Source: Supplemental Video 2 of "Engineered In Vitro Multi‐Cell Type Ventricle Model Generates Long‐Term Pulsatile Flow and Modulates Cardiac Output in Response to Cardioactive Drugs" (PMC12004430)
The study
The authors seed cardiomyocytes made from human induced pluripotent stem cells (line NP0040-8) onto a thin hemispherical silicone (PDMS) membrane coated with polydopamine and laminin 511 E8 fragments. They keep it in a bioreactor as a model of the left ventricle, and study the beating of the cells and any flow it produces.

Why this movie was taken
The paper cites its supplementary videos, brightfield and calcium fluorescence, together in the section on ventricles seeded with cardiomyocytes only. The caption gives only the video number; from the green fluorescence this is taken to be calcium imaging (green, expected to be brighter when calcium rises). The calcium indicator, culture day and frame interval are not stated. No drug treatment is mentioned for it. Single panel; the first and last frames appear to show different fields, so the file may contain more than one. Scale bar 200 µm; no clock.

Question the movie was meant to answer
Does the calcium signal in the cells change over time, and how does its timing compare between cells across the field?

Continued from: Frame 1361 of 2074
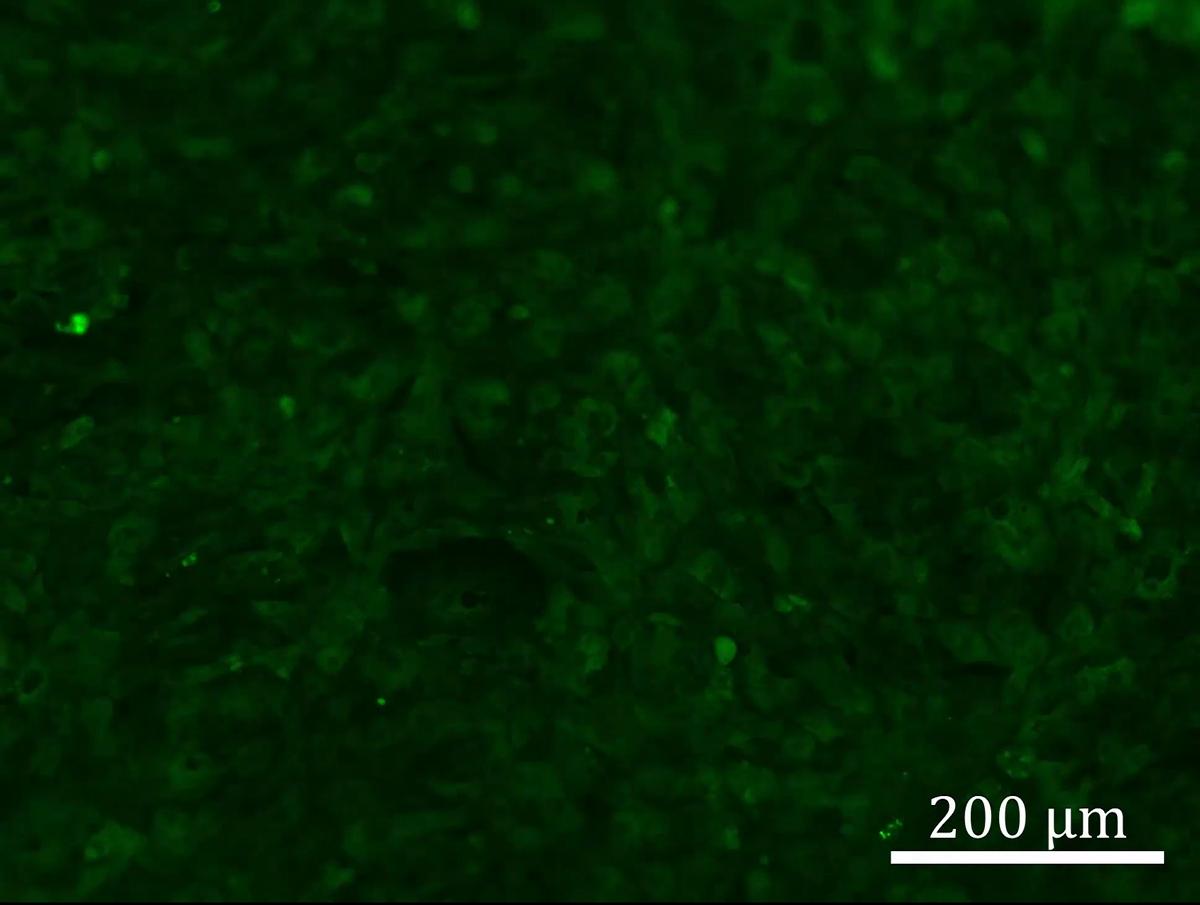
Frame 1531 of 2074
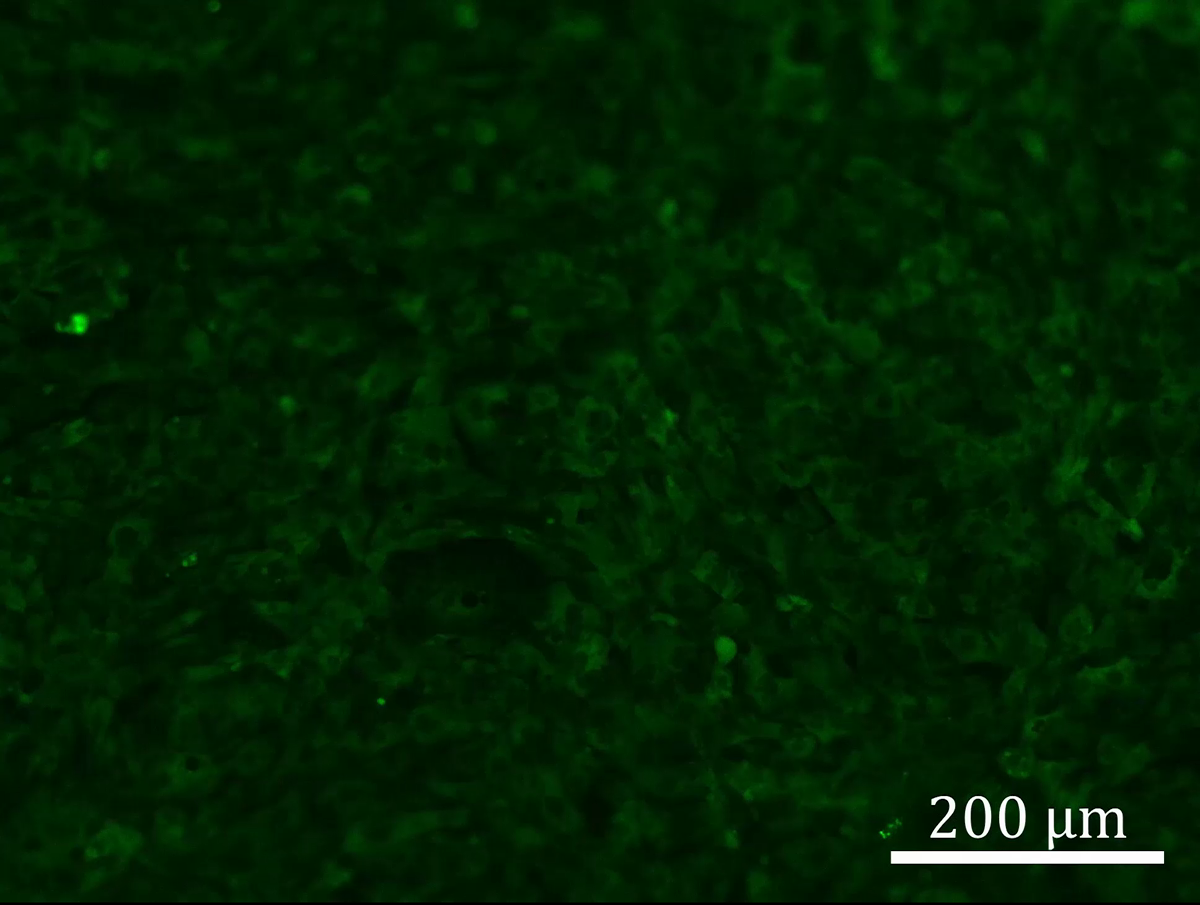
The third sheet completes its third beat and fires a fourth. Cytoplasmic calcium climbs on from 1361 to a peak near 1373, so release and continuing entry carried it further, with indicator lag possibly adding to the climb. It then falls to a low by 1477, as SERCA and sodium-calcium exchange would produce, rebounds field-wide from about 1478 to a peak near 1493 and declines again.

The upstrokes are about 121 frames apart, matching the two earlier intervals of 120 and 121, so this sheet has a very regular pacemaker, or is paced. Each of the four peaks also reaches nearly the same height.

Cell margins and several small openings look sharper at 1531 than at 1361. Fine detail is always poorest in the steep part of a calcium rise and best some 15 to 30 frames after it in this recording, so this need not be movement, and a membrane stuck to glass could hardly lift. The granules barely move sideways.

Cells all around the dim patch share the phase while the patch changes little. The corner that led before is again ahead through the rise, by about one frame.

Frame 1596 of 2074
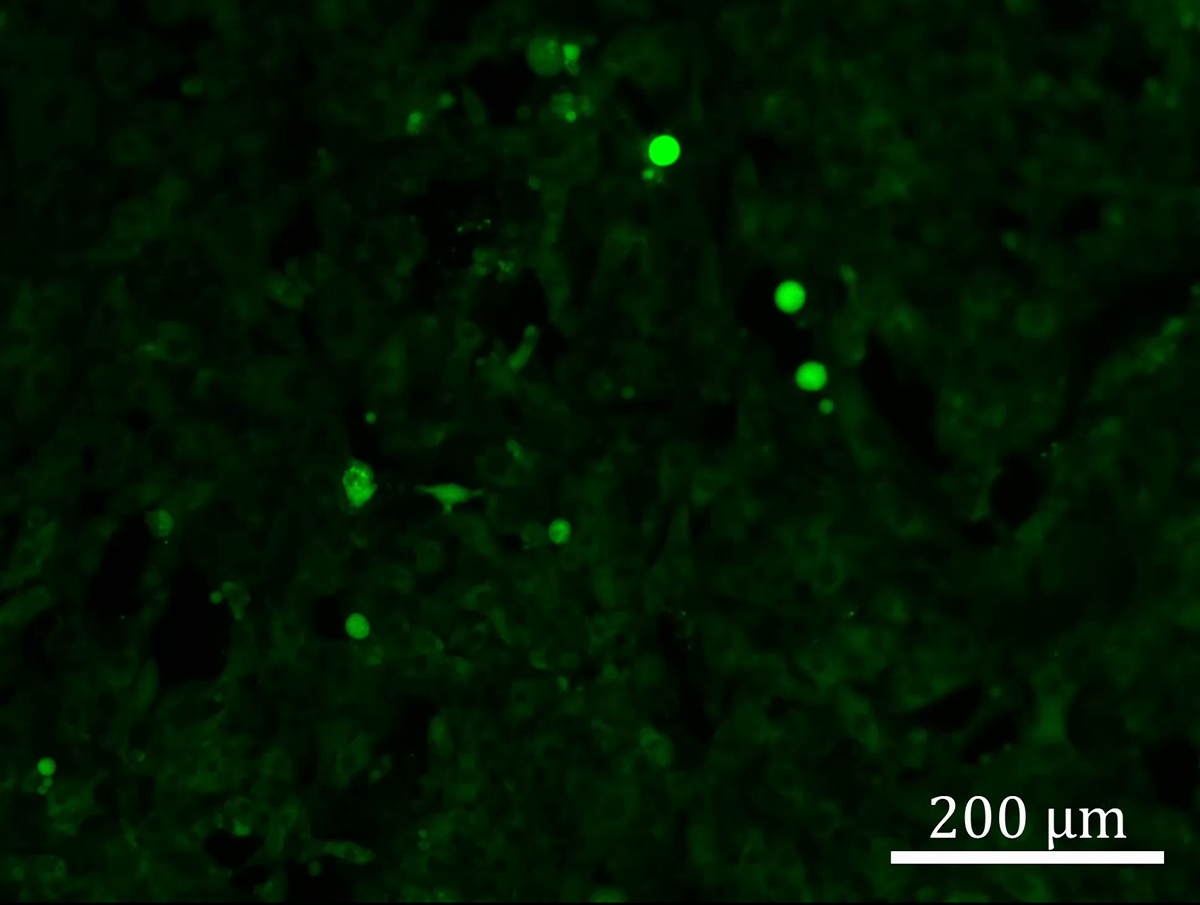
The movie leaves the third preparation on the falling side of its fourth beat and opens on a fourth, Sample 4, which must show its own rhythm and coupling. Its spread cells form a sheet with faint cytoplasmic signal, perhaps because the indicator is weakly loaded or displayed more dimly; a single frame cannot say where in a beat they are, just as frame 156 of the first sample looked quiet while its calcium was still falling.

Many more intensely bright, rounded cells lie on this sheet than on the third, several beside dark gaps, and some have small bright bodies next to them. These are probably detaching or dying cells, the small bodies perhaps blebs or fragments, and cell loss could have opened the gaps. The smooth, evenly filled spheres probably still have intact membranes that retain dye. One rounded cell is granular, perhaps from dye in organelles.

A small bright cell near the centre still extends thin processes, so it may be retracting, overloaded with calcium, or a non-myocyte. If it stays steady while the sheet cycles, it is probably uncoupled.

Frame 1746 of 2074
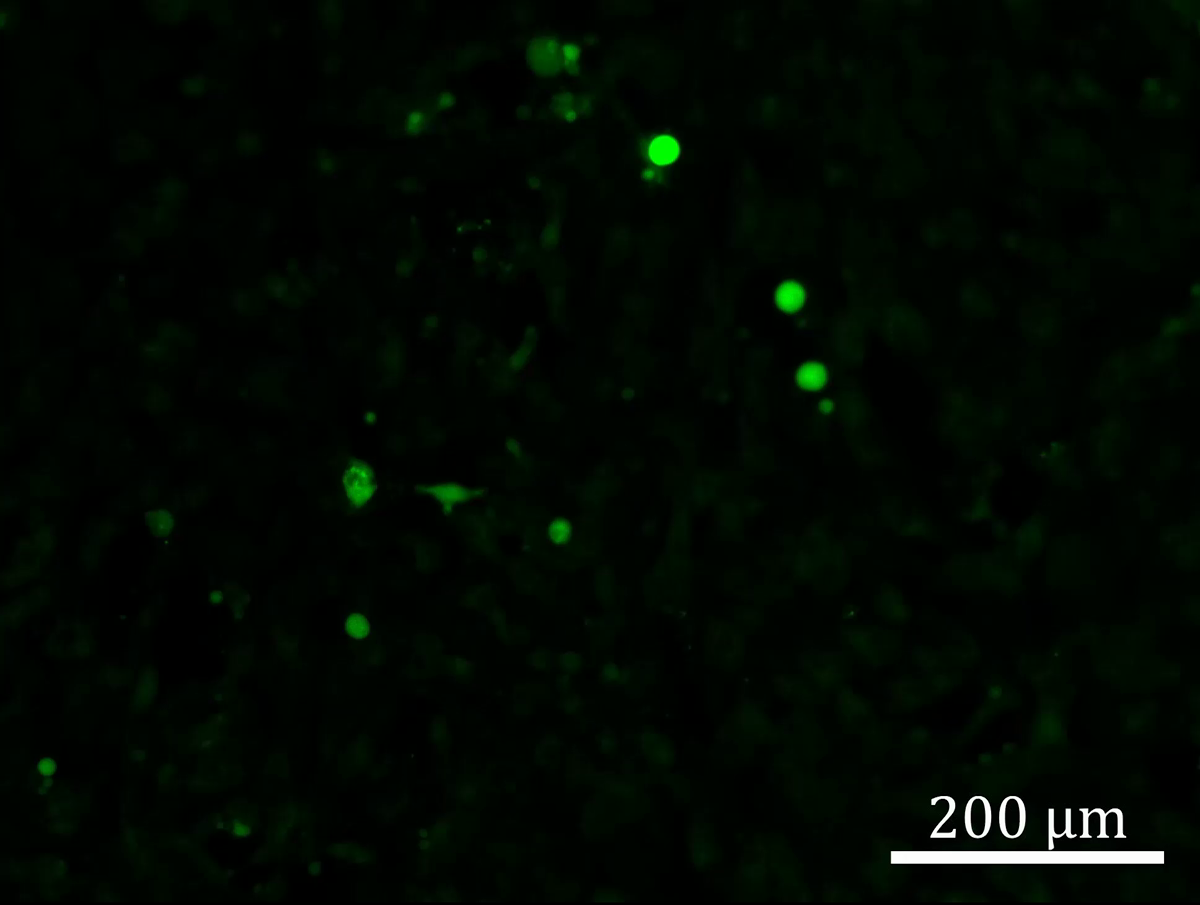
The fourth sheet beats as well, and faster than the others. Its signal starts high at 1596, then runs three full transients: upstrokes begin near 1626, 1666 and 1706, with peaks near 1637, 1677 and 1717, before the lowest level at 1746. Each release is probably through ryanodine receptors, triggered by calcium entry.

The upstrokes are 40 frames apart with hardly any variation, against about 84 in the first sample, 95 to 144 in the second and 121 in the third, and playback is labelled real-time throughout. The fall is quicker too, reaching half height in about 8 frames against 20 or more elsewhere. SERCA and sodium-calcium exchange probably clear calcium faster here, although a dark display that clips the dimmest cells could shorten the apparent decay.

Cells on both sides of the gaps share the phase, consistent with coupling. The small cell with processes and the bright rounded cells do not follow the beat, so they are probably uncoupled, non-myocyte or dying; the very brightest is saturated and cannot be judged.

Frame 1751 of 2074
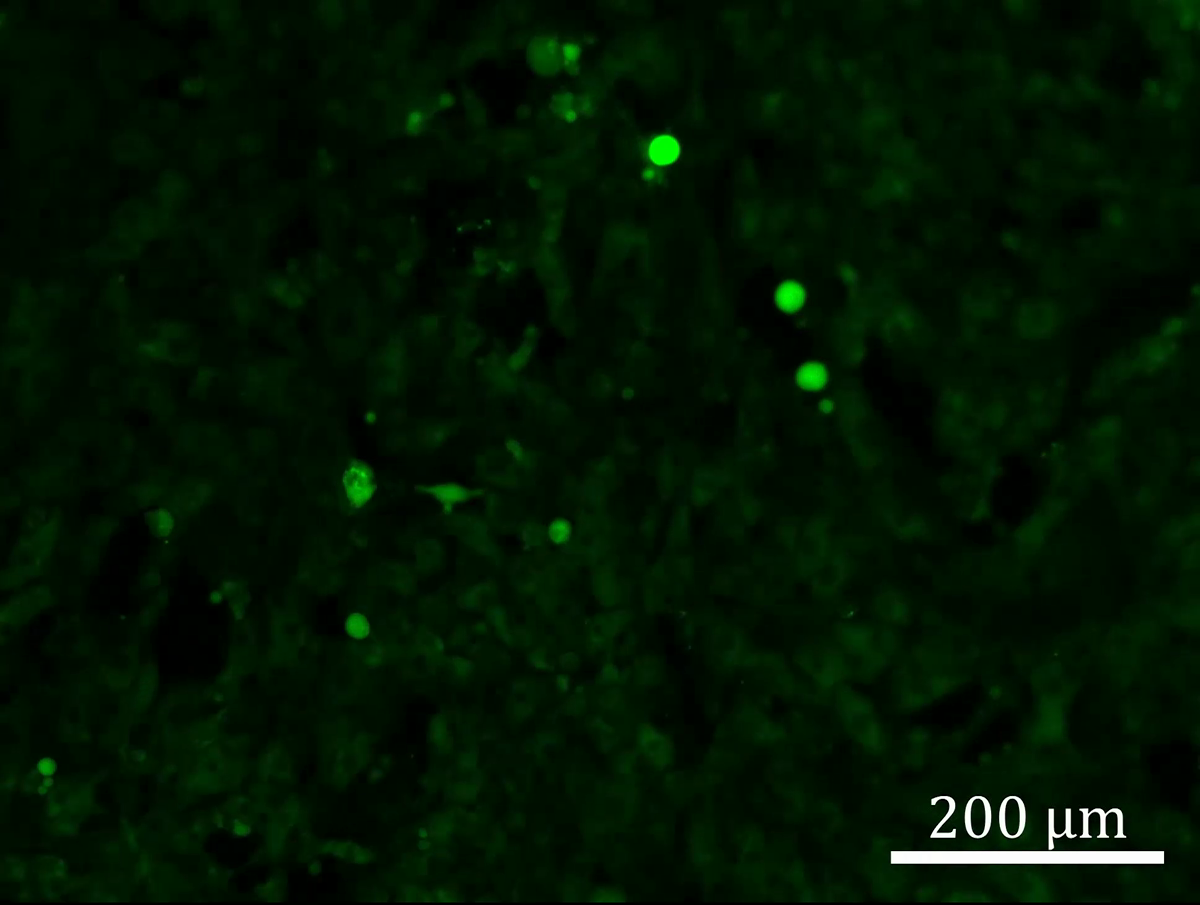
The fourth sheet ends diastole and fires its next beat. Cytoplasmic calcium begins to rise across the field within a few frames of 1746 and is higher again at 1751, so 1746 sat at the foot of this transient. Near-synchronous ryanodine-receptor release triggered by calcium entry probably drives this steep start, and the peak may still lie ahead.

The previous upstroke began near 1706, so this one follows after 40 frames, the same interval as the two before it. The quick beat is therefore regular so far, as expected of one dominant pacemaker, or of pacing.

Cells on both sides of the gaps have all partly risen by 1749, and no side of the field clearly leads, so any conduction delay fits within about two frames and the wave's origin stays hidden. The small cell with processes and the bright rounded cells stay steady. Rounded cells and granules do not move, so shortening has not visibly begun; the gaps stand out mainly because their bordering cells brightened.

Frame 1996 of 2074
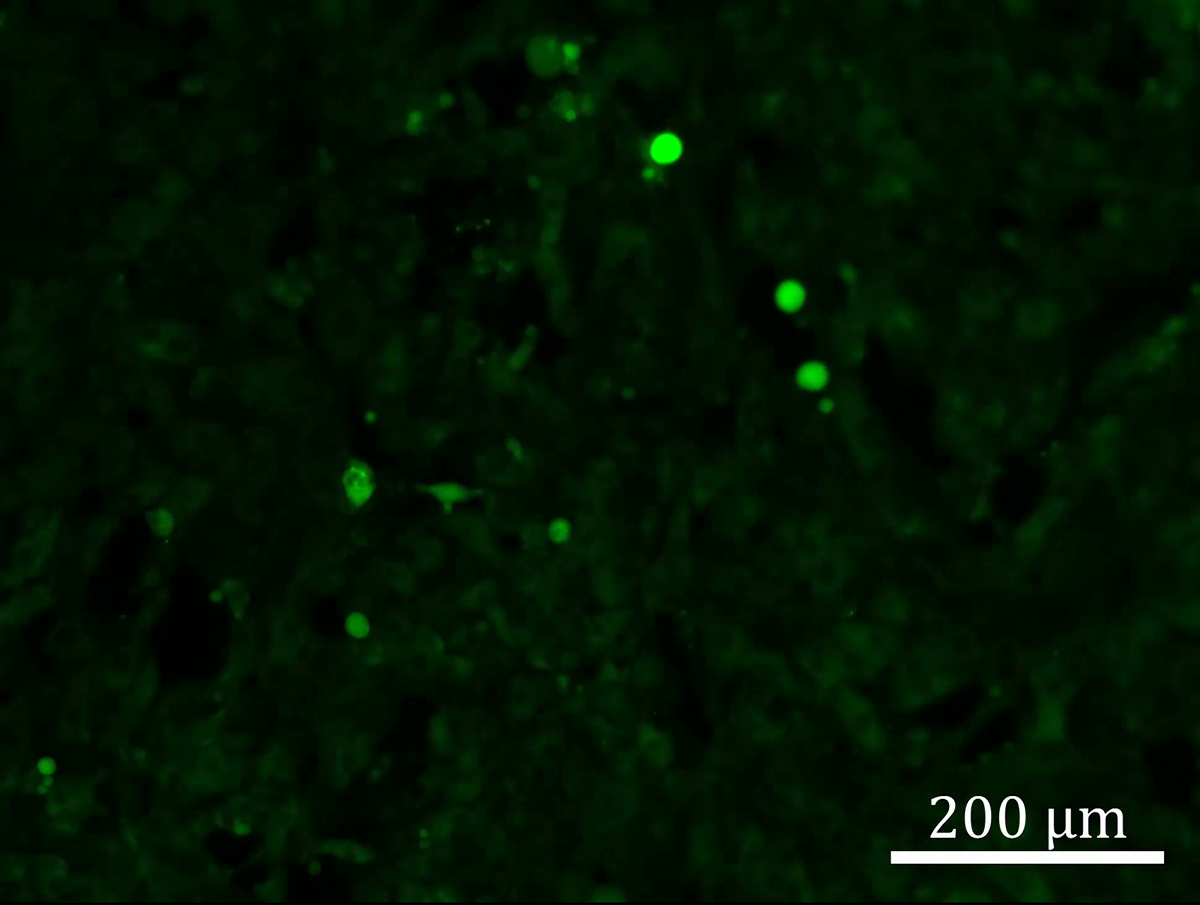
The fourth sheet keeps beating through this interval. It finishes the upstroke of 1751, peaking near 1757, then fires six more times, with upstrokes beginning near 1786, 1826, 1866, 1909, 1950 and 1990. Frame 1996 therefore catches another rise, at about the same point as 1751, rather than a sheet that has stayed still. Intervals hold at 40 to 43 frames and peak height is constant, so the pacemaker is regular and each release is refilled in time, presumably by SERCA reloading the sarcoplasmic reticulum.

The field rises together in each beat, and neither side leads by more than a fraction of a frame. Activation is tighter here than in the second and third sheets, which would fit faster conduction or a wavefront arriving face-on from elsewhere.

The unsaturated rounded cells and the small cell with processes do not follow the beat but fade by about 5 to 12% while the sheet's peaks hold, perhaps by bleaching or slow dye loss. The brightest rounded cell creeps about 2 µm away from its small attached body, without returning, while the other rounded cells stay put. That fits a loosely held cell being nudged, not a contraction of the sheet. Gap margins keep their positions.

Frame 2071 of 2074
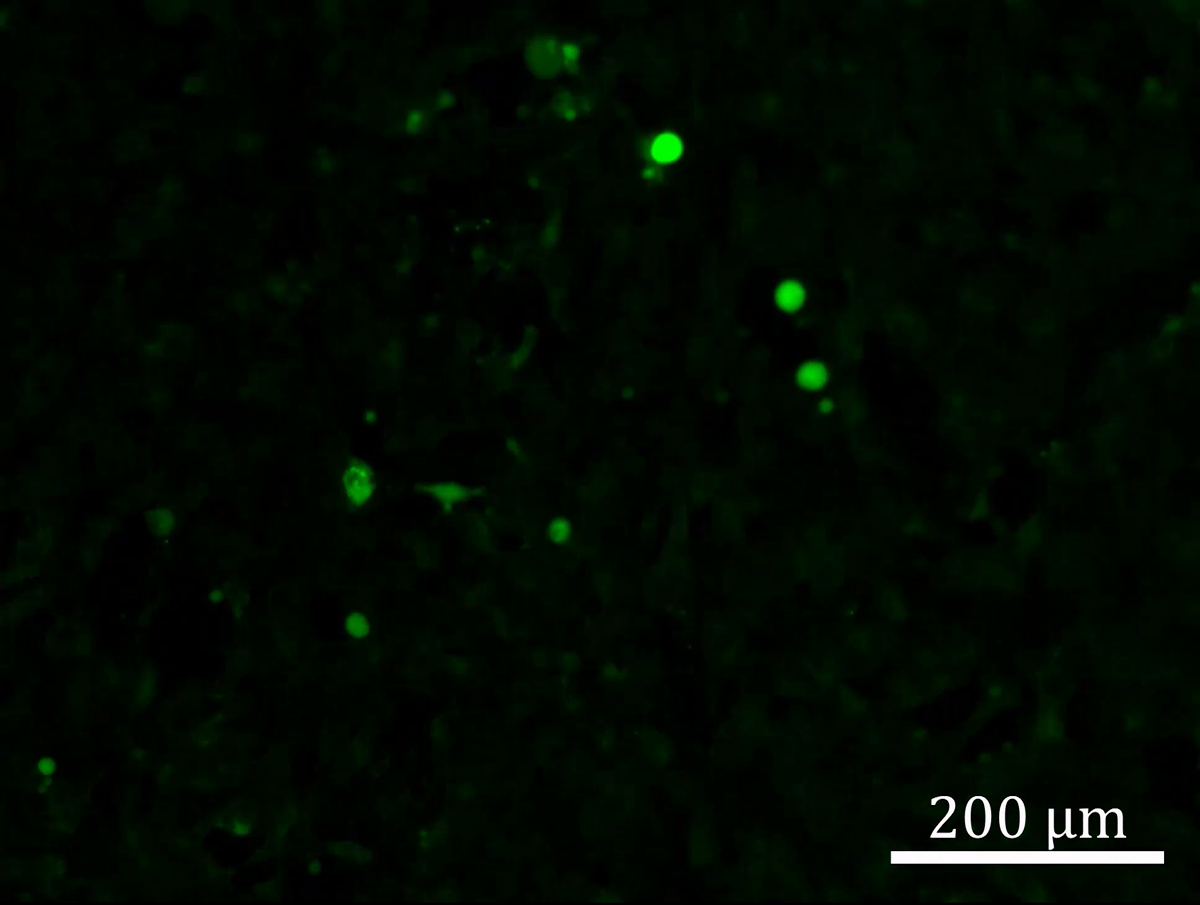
The fourth sheet completes the beat rising at 1996 and runs one more before the movie ends. Cytoplasmic calcium peaks near 2001, falls to a low near 2029, rises field-wide from about 2031 to a peak near 2041, then drops again to a low by 2071, when the next upstroke would be due. The interval is again about 40 frames, as in every beat of this sheet. It therefore beats about twice as fast as the first sample (84 frames) and three times as fast as the third (121); preparation, maturity or temperature could explain that.

Most of the rise takes about 10 frames and the fall about 28. Fast triggered ryanodine-receptor release, then removal by SERCA and sodium-calcium exchange, would give this asymmetry.

Cells on both sides of the gaps share the phase, as in every sample, consistent with gap-junction coupling, and no side of this field leads, so conduction direction remains unresolved here. The bright rounded cells and the small cell with processes do not follow the beat, supporting their exclusion from it.

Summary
These human iPSC-derived cardiomyocytes, loaded with Fluo-8, form sheets that run repeated, field-wide calcium transients. Known cardiomyocyte physiology explains the shape: calcium entry triggers rapid ryanodine-receptor release, then SERCA and sodium-calcium exchange probably clear it more slowly. The movie shows four preparations in turn, so differences between them are not one sheet changing. Its title says playback is real-time, so they share a time scale.

The first beats about every 84 frames, with peaks near 226, 312, 397 and 481. The second (seen from 596) is uneven, at about 144, 95 and 135 frames. The third (from 1105) is regular at 120 to 121, peaking near 1133, 1253, 1373 and 1493. The fourth (from 1596) is quickest, at 40 to 43, with eleven upstrokes. Pacing is probably spontaneous, though external pacing is not excluded.

Contraction is not resolved: most features shift by under half a micrometre during a beat and gap edges stay put, as a membrane stuck to a glass coverslip would favour. Bright rounded cells, probably dying or detaching, do not follow the beat.

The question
Calcium clearly changes over time: the signal rises and falls repeatedly in all four sheets, for example low at 466 and high at 477, while non-cycling rounded cells argue against lamp changes.

Across each field, cells share the phase, including on both sides of gaps, but not perfectly. In the third sheet one corner leads in all four upstrokes; at 1357 it is rising while most cells are at rest, and the far side follows by about one frame over some 650 µm. In the second sheet one corner leads by somewhat less in the three upstrokes whose start is seen. The first hints at a side-to-side lag in one beat (381); the fourth shows none. Repeated direction favours a conducted wave, presumably through gap junctions, over independent firing. The lags are finer than the sampling, and faster-rising cells could mimic part of them. The frame rate is not stated; if it is 30 per second, a guess, the beats last about 2.8, 3.2 to 4.8, 4.0 and 1.35 s.

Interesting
1. The second sheet fires near 832, before calcium has fully cleared, then waits about 135 frames. This could be an early beat that resets the pacemaker. The same corner leads in the early beat as in its neighbours, so an unsteady pacemaker on that side seems likelier than a competing site opposite. The short interval is certain, the cause is not. Wider, faster recordings with voltage dye, with and without ryanodine-receptor stabilisation, would test it.

2. Some attached cells barely cycle: the isolated spindle cell (sheet two), the dim patch (three) and the small cell with processes (four). They could be non-myocytes, uncoupled or poorly loaded with dye. I am confident they are quiet, unsure why. Troponin T, vimentin and connexin 43 staining, plus dye-transfer tests, would separate these.

3. Decay to half height differs between sheets: about 8 to 12 frames in the fastest, 20 in the first, and 29 to 33 in the two slow ones. Yet within the second sheet it stays near 29 to 33 although the interval varies from 95 to 144. Differences between preparations, such as maturity, temperature or dye buffering, therefore seem likelier than beat-by-beat rate dependence, at least over that range. Confidence is moderate, since the fourth sheet's dark display may shorten its apparent decay; pacing all sheets equally would decide.

